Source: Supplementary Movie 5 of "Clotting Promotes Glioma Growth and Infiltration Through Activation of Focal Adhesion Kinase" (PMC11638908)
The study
The authors embed human glioblastoma cells in three-dimensional gels of fibrin, clotted plasma or Matrigel, and follow cell shape, movement and number to test how the surrounding matrix affects the cells.

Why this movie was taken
It belongs to a set of live recordings comparing cell lines and matrices. This one shows U343MG human glioblastoma cells on day 1 after embedding in fibrin; other movies show U87MG and U373MG cells in fibrin, and U87MG cells in Matrigel. No drug or gene knockdown is mentioned for this movie. It is a single panel of phase-contrast images in grey, with no fluorescent marker. Cells lie at different depths in the gel, so some may be out of focus. The methods give one image every 10 min for the live imaging, over 3 days in total; no clock or scale bar is visible in the frames supplied, and the exact start time is not stated.

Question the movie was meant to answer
What do the shape, extensions, position and number of U343MG cells do during the first day in fibrin, if they change at all?

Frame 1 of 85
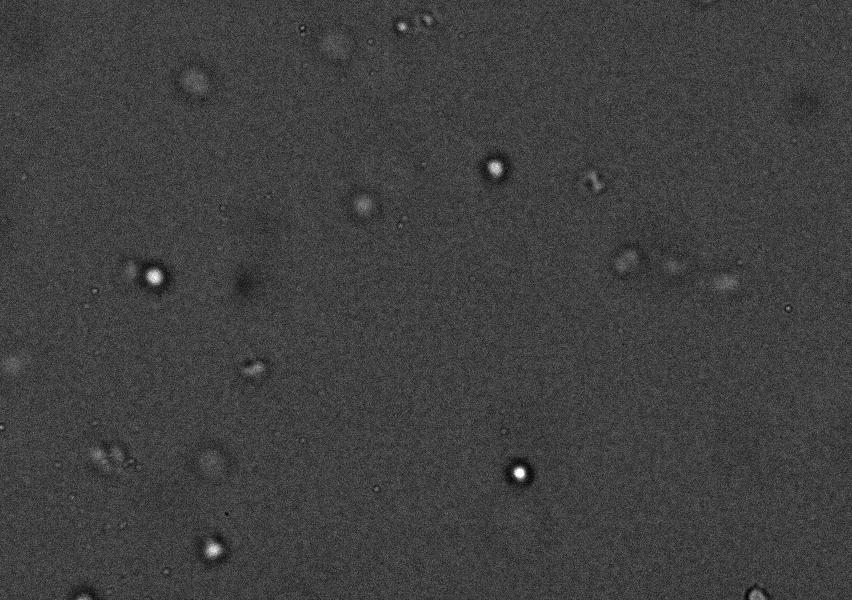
U343MG glioblastoma cells sit singly, in a sparse scatter, inside a fibrin gel, the fibrous mesh that thrombin makes from fibrinogen during clotting. Glioblastomas have leaky, often thrombosed vessels, so tumour cells can meet this matrix in the brain. In other work, cells grip fibrin through integrins such as αvβ3, which couple the fibres to actin. Actin polymerisation then pushes out protrusions, and myosin pulls on the mesh. To advance, a cell must squeeze through the pores or open them, for example by activating plasmin on its surface. The movie asks whether these cells do any of this on day 1, or divide, or stay as they are.

At this point most cells are still rounded: the sharpest are compact and strongly refractile, and none shows a long process. That is what cells look like when they have been detached, suspended and trapped as the gel set, with cortical tension outweighing adhesion. A few are two-lobed or irregular, which could mean touching neighbours, blebbing, early protrusion or late division; one frame cannot separate these. Fainter, blurred cells lie at other depths, so thin extensions on them could be missed. The fibrin fibres are not resolved, and roundness alone does not tell whether a cell is healthy.

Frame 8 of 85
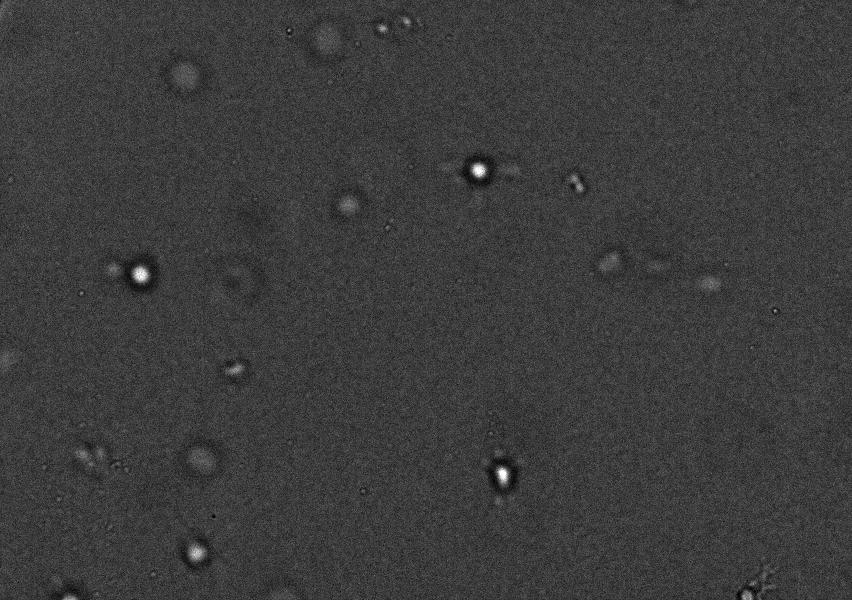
A few U343MG cells now appear to have left the rounded state and reached into the fibrin, while most stay compact. The cell at the lower right edge, smooth at first, carries a branched process about as long as its body. The bright cell in the lower centre has become oval, with faint projections at opposite ends, and the upper central cell shows faint extensions on two sides of a still-round body. Probably integrins have gripped fibres and actin is pushing thin protrusions through the pores, before the body itself spreads.

Apart from a slight hint at the edge cell one or two frames earlier, these changes arrive in one step, together with a jump in drift and a focus shift. The U87MG and U373MG recordings of the same set jump at the same frame, and there whole cells have changed shape, so imaging was probably interrupted for all of them. The protrusions then grew unseen over an unknown time, not within one frame interval. The cells keep their mutual spacing, so their common shift is drift rather than migration, and no division is visible.

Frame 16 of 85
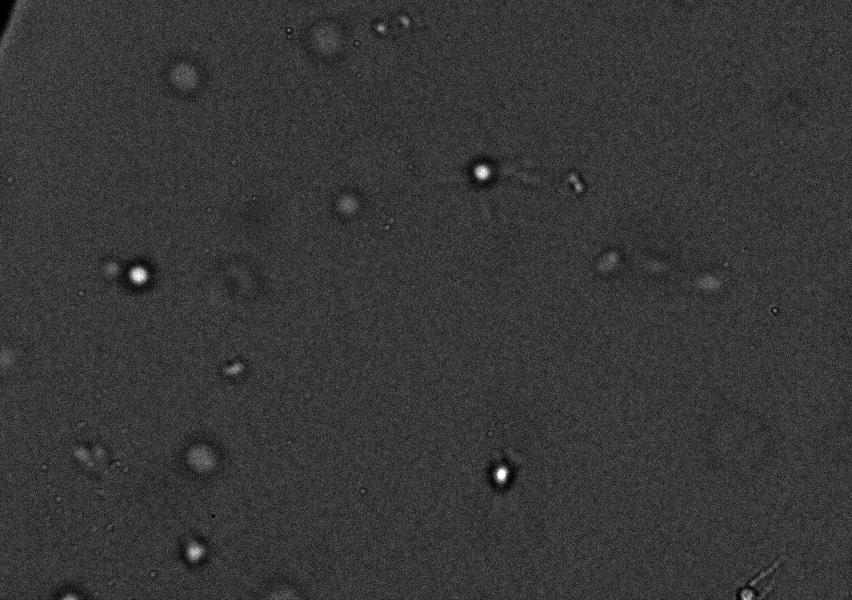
The few U343MG cells that had begun to reach out are extending and reshaping their protrusions, while their bodies stay round. The edge cell's branched process has become two straighter, nearly parallel ones on the same side, the longer about two body diameters. The upper central cell's short, blurred extensions have lengthened into thin rays, two on one side, one below and a fainter one opposite. This develops over several frames with the other cells holding focus, so it is probably real growth, although the first appearance was not recorded.

Actin probably pushes these arms along fibres, with adhesion and myosin tension keeping them straight. As its rays lengthen, the upper central body shifts toward the longer pair by about a quarter of its diameter and then stops, which fits a cell pulling on its new grips while the other rays hold it back. The lower central cell stays oval with faint projections that come and go. A very faint straight line beside the lowest sharp cell on the left may be a first protrusion or fibrin under pull. Most others are unchanged, and none divides.

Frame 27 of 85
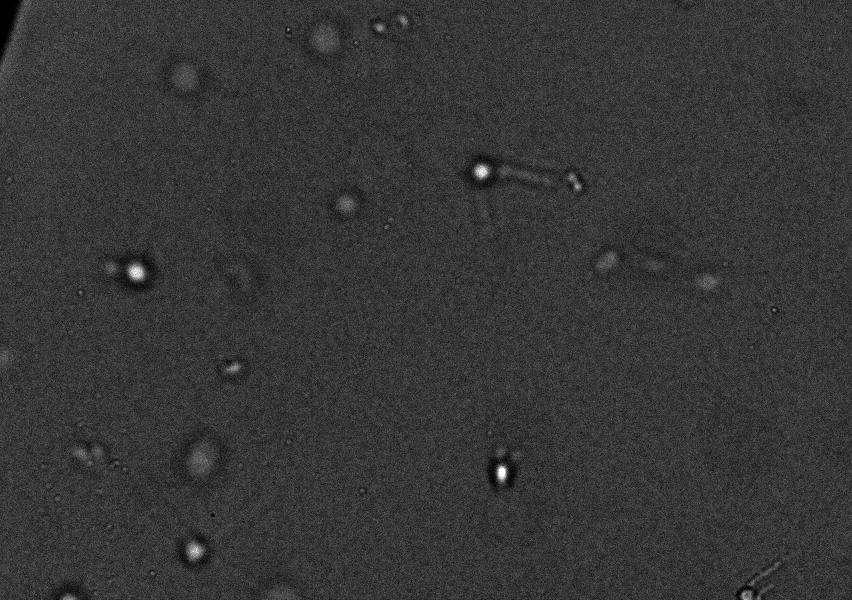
The upper central U343MG cell is turning a several-sided reach into one dominant arm. The two rays on one side give way to a straighter, better-defined process, about three to four body diameters long, that nearly reaches the small two-lobed object beside it. The faint opposite ray fades early, while the one below persists. Probably the arm with the firmest integrin grip is reinforced by actin and the others lose out. Contact is unproven, since depth is unknown, and the body moves no further, so this is polarisation without travel so far.

The lower central cell is probing rather than committing: a short projection appears below, fades, and is followed by small knobs at the opposite end, while its body stays elongated. The edge cell keeps its longer arm, but the second now looks shorter and more splayed, suggesting partial retraction. The lowest sharp cell on the left stays round but now has very faint straight lines on two or three sides; because they persist from frame to frame, slender protrusions or tensed fibrin bundles are likelier than noise. A large blurred cell in the lower left turns oval only in the last frame, perhaps beginning to spread or shifting in depth. Most others stay compact, and none divides.

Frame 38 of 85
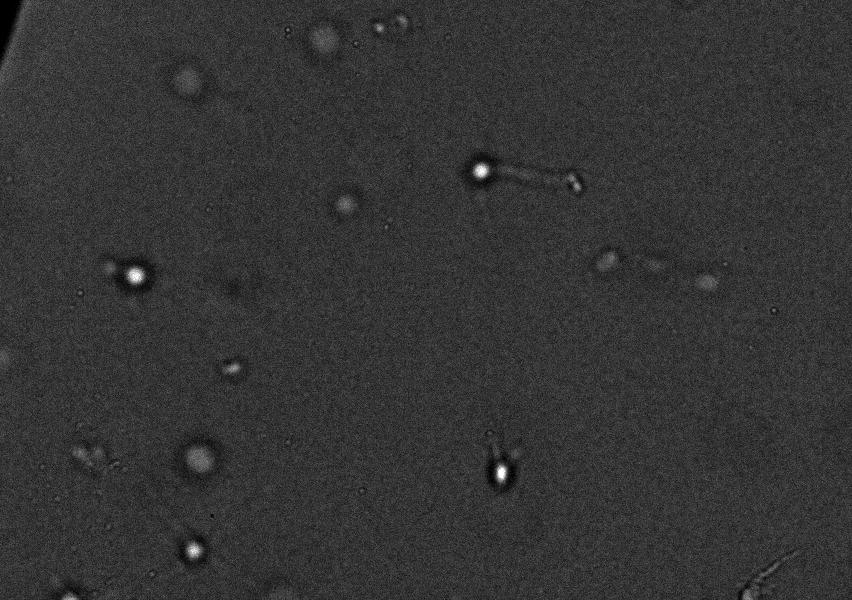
The responsive U343MG cells keep concentrating their reach on one side, while their bodies stay nearly in place. The upper central cell loses its lower ray, which persists for most of the interval and then fades to a stub, while its long arm remains directed at the two-lobed object. The edge cell goes further: its second arm disappears, the other lengthens, and its body is less round and merges into the arm's base. Adhesion and actin flow probably now favour one front, with cytoplasm perhaps starting to enter it.

The lower central cell still has no settled polarity. Short projections below it come and go, then two thin arms rise from the opposite end, the longer one beaded at its tip. The straight lines at the lowest sharp left cell grow clearer and now cross it roughly as an X, the one toward the irregular cluster being longest. Such a pattern fits several slender arms, or fibrin pulled taut, around a cell anchored on all sides. A blurred, tapering tail also shows on one rounded cell higher up on the left, though its depth is uncertain.

The large lower-left cell is round again, so its earlier oval outline was not lasting spreading. No cell divides.

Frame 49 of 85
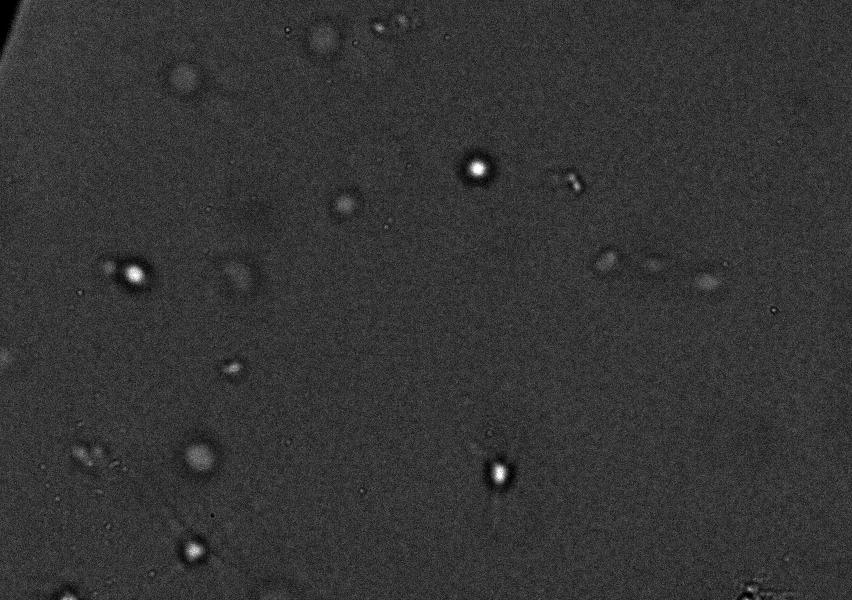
The U343MG cells that looked most polarised are now withdrawing their arms, so the single fronts I described were not stable commitments. The upper central cell keeps its long arm at first; the arm then becomes patchy and vanishes next to the body, leaving it smooth and round, while a faint fragment beside the two-lobed object persists. Its lower ray briefly regrows and disappears too. As the arm goes, the body slips back, away from the object, by about a fifth of its diameter, roughly undoing its earlier shift. That recoil suggests that the arm was under tension and that its adhesions let go; the fragment could be the arm's far end left behind. The edge cell loses its long arm within one frame early on and puts out short, splayed ones in a new direction, although the image border cuts it off.

The lower central cell swaps its upper arms for a faint one below. The lowest sharp left cell keeps its thin lines on all sides, supporting real protrusions or tensed fibrin. The bright cell higher on the left, beside a small companion, becomes slightly oval.

The blurred cell to the right of that oval cell becomes brighter and more solid, perhaps by rounding or changing depth. No division is visible.

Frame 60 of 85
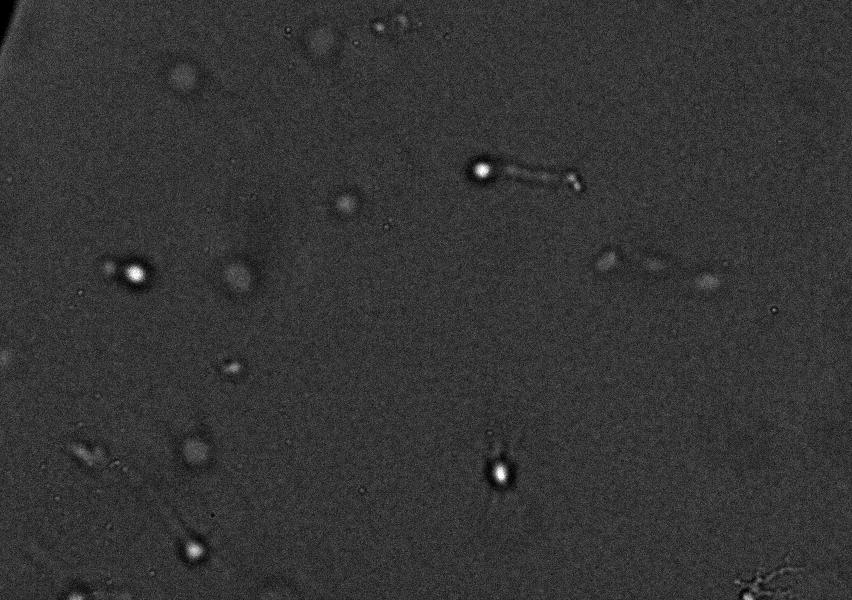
The upper central U343MG cell rebuilds its arm along nearly the same path, so withdrawal did not erase its direction. Its round body first elongates as the arm reappears, then a thicker, clearly edged process spans the gap to the two-lobed object and persists while the body rounds up again. Regrowth within a few frames suggests a reused track: perhaps fibrin already aligned or opened by the first arm, or the fragment that had stayed near the object. The body returns toward the arm by about a quarter of its diameter, reversing the recoil, so the process again tugs the cell without clear travel; contact remains unproven.

The edge cell now grows a longer, branched arbor, probably exploring several pores at once. A second cell, cut by the border at the lower left and rounded until now, joins in: a short process runs along the border, and late in the interval a broad, blurred one rises obliquely from it. The lowest sharp left cell becomes more bipolar: its line toward the irregular cluster strengthens into a tapered process, a weaker one stays opposite, and the two side lines fade. The lower central cell keeps probing, with short projections below, then two thin arms above.

The blurred left cell fades and returns, so its earlier emergence was probably a depth effect. Most other cells stay compact, and none divides.

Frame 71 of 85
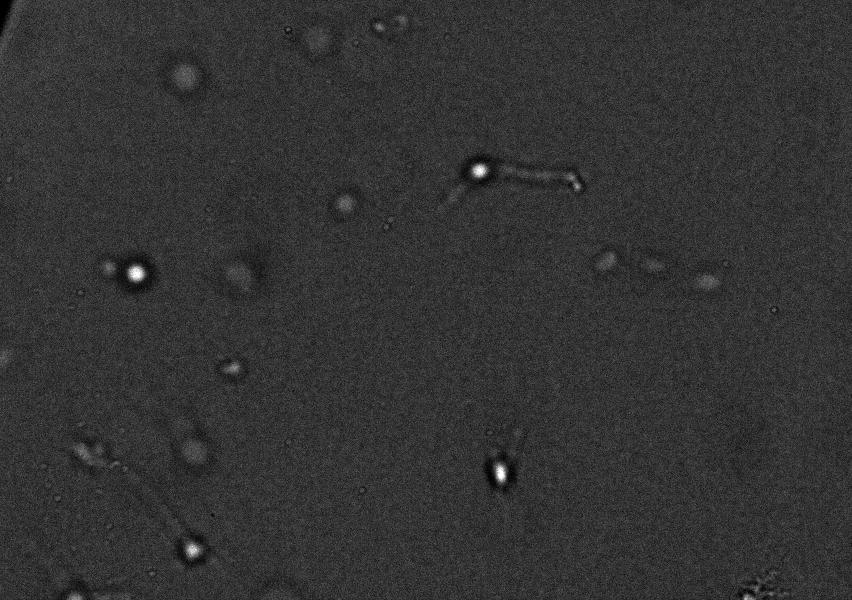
The upper central U343MG cell becomes bipolar: it keeps the rebuilt arm to the two-lobed object and, late in the interval, sends a shorter, tapered process from nearly the opposite side. Its body stays round and sits only slightly toward the new arm, so the cell is probably held under tension between two fibrin anchorages rather than travelling. The persistence of the first arm shows that a new front need not replace the old one.

The lowest sharp left cell also sustains its reach: its process is now traceable almost to the irregular cluster, whose lobes rearrange, though contact or pulling is unproven. The cell cut by the lower-left border likewise keeps both of its new processes, so it too has begun to reach out lastingly. By contrast, the edge cell on the right abruptly shortens its long upper branch by about half between two frames, probably by retraction, and then holds the shortened branch together with one along the border. The lower central cell keeps switching ends, from short projections below to an arm above. The bright middle-left cell stretches for a few frames and rounds up again.

A faint lobe shows beside the blurred lower-left cell late in the interval; protrusion, blebbing or a neighbour at another depth could explain it. No division is evident.

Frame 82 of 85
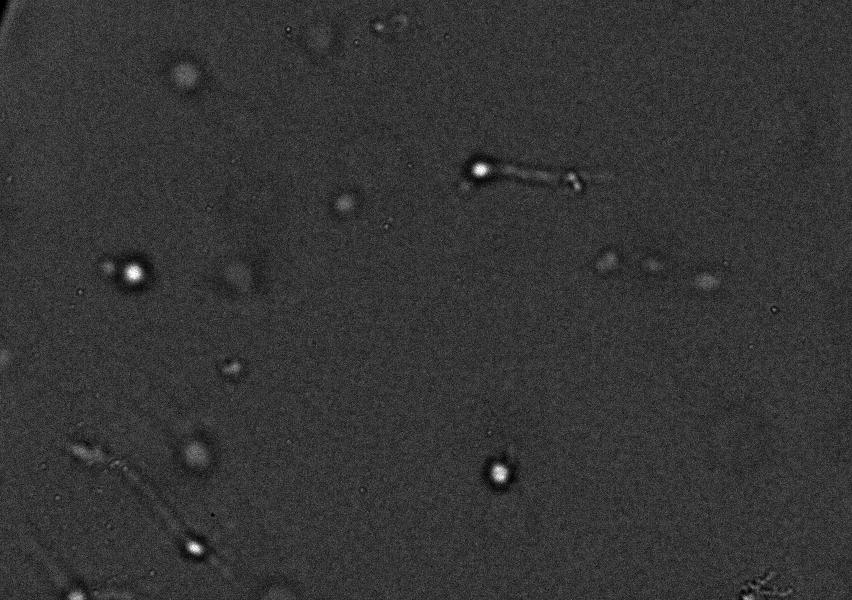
The upper central U343MG cell returns to a one-sided reach: its newer rear process persists for most of the interval, then shrinks to a stub, while the long arm holds and a thin extension appears beyond the two-lobed object. The object is therefore probably not the arm's endpoint; the tip may be passing it along the same fibrin track, although a process from the object itself is possible. While the rear arm lasted, the body sat slightly toward it; as that arm goes, the body slips back by a small fraction of its diameter, which fits a cell held between opposing pulls. The slip is only a recoil, not a step forward.

The lower central cell extends two diverging arms upward, with short projections below, then loses nearly all of them between two frames and rounds up. Such slow growth and fast collapse suggests adhesions letting go under myosin tension.

The lowest sharp left cell instead stabilises: its long process becomes clearer, its body elongates along that axis, and a faint line shows opposite. The cell at the lower-left border also keeps its arms. The faint lobe beside the blurred lower-left cell brightens, then dims without clearly disappearing, so a broad protrusion and an out-of-focus neighbour both remain possible. Most cells stay compact, and none divides.

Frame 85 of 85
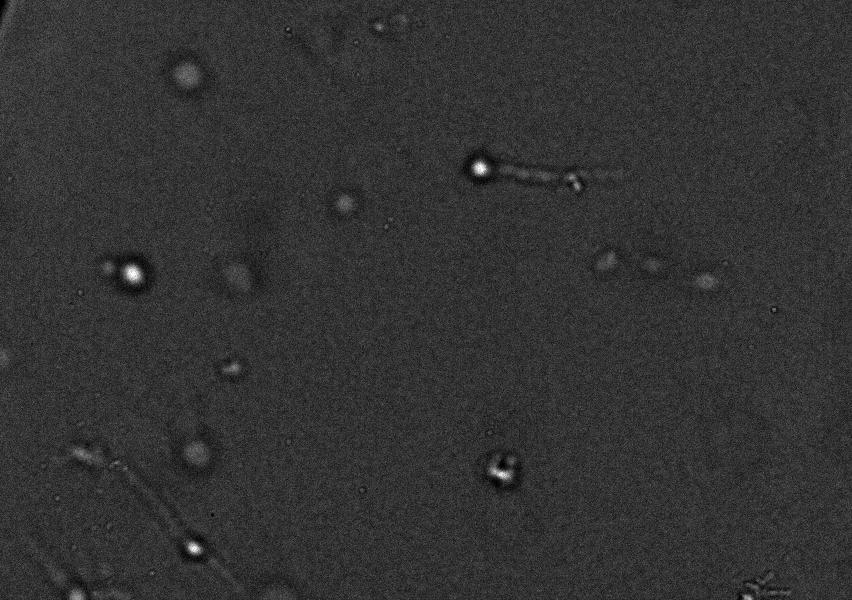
The lower central U343MG cell, having drawn in its arms, changes abruptly: it stays compact and refractile through frame 84, then breaks into several uneven lobes in the last frame. Its cortex is probably blebbing, with pressure pushing membrane out where actin support fails. Apoptosis would fit, but so would mitosis, because cells round up to divide and can bleb during cytokinesis. No two clear daughters are visible, and one frame cannot decide. The earlier arm collapse, which I read as adhesions letting go under tension, may instead have been the start of this rounding.

The upper central cell loses its rear stub while the thin extension beyond the two-lobed object lengthens, strengthening the case for a process continuing past it. Its body stays put. The lowest sharp left cell keeps its long arm and a clearer line opposite. Most others remain compact. Over the recording, a minority reached and retracted repeatedly, with little net travel and no confirmed division.

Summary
U343MG cells start as rounded bodies trapped in fibrin. Known biology suggests that integrins grip the fibres, actin extends protrusions and myosin retracts them; none of these molecules is imaged here. Imaging was probably interrupted between frames 7 and 8, because the companion recordings jump there too, so times are counted from frame 8 at 10 min per frame. By frame 8 a few cells have reached out, unseen. By 1.3 h (frame 16) the upper central cell has several thin rays, which by about 3 h give way to one long arm. That arm is lost next to the body at about 6.5–7 h (frames 47–49), is back along nearly the same path within about half an hour, gains a temporary opposite process near 10–12 h, and is still present at the end (12.8 h). The lowest sharp left cell shows faint lines on several sides early, then stabilises one long process and elongates along it. A cell at the lower-left border sends out two lasting processes from about 8 h. The edge cell on the right repeatedly grows and shortens branches. The lower central cell probes at both ends, rounds up, then becomes lobed in frame 85. Most other cells stay compact.

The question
Partly answered. A minority of U343MG cells extend long processes, some changeable and some lasting, while most bodies stay round or compact (compare frames 1, 16, 49, 71 and 85). Extension does not become travel: after common drift is allowed for, the upper central body shifts by only about a quarter of its diameter, toward the arm while it is out and back when it is lost. In the companion day-1 fibrin recordings, many U87MG and U373MG cells elongate and change position over the same frames, so this U343MG field is the less responsive one. No division is confirmed, and cell number shows no clear change; the lobed cell in frame 85 is unresolved. Out-of-focus cells may hide protrusions or changes in number. One field per condition cannot show that fibrin, or the cell line, causes the difference.

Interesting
First, the upper central cell loses its arm by frame 49 and rebuilds it along nearly the same path. The first arm may have left aligned fibres or a proteolytic tunnel. I am confident of the reuse but unsure of its cause, since a fragment stays beside the two-lobed object throughout the loss and could have guided or rejoined the new arm. Labelled fibrin, a membrane marker, and plasmin or MMP inhibitors would separate these.

Second, long arms tug the body without advancing it. The upper central body moves toward a growing arm, recoils when the arm is lost and returns when it regrows, and it slips again when the rear arm goes. Tension in the arms is the likely reason; cytoplasm shifting in and out of them could add to it. Other work shows that small pores and a stiff nucleus limit confined migration (PMC6015082), but weak traction could also explain the lack of travel. Confidence is high for the small reversible shifts, low for why travel fails. Fibrin of different densities, bead-based traction measurements and nuclear labelling would test it.

Third, the lower central cell loses its arms between frames 80 and 81, stays round for about 40 min and becomes lobed in frame 85. This could be apoptosis, division or non-lethal blebbing; confidence in any one is low. Longer recording with histone and caspase reporters would decide.

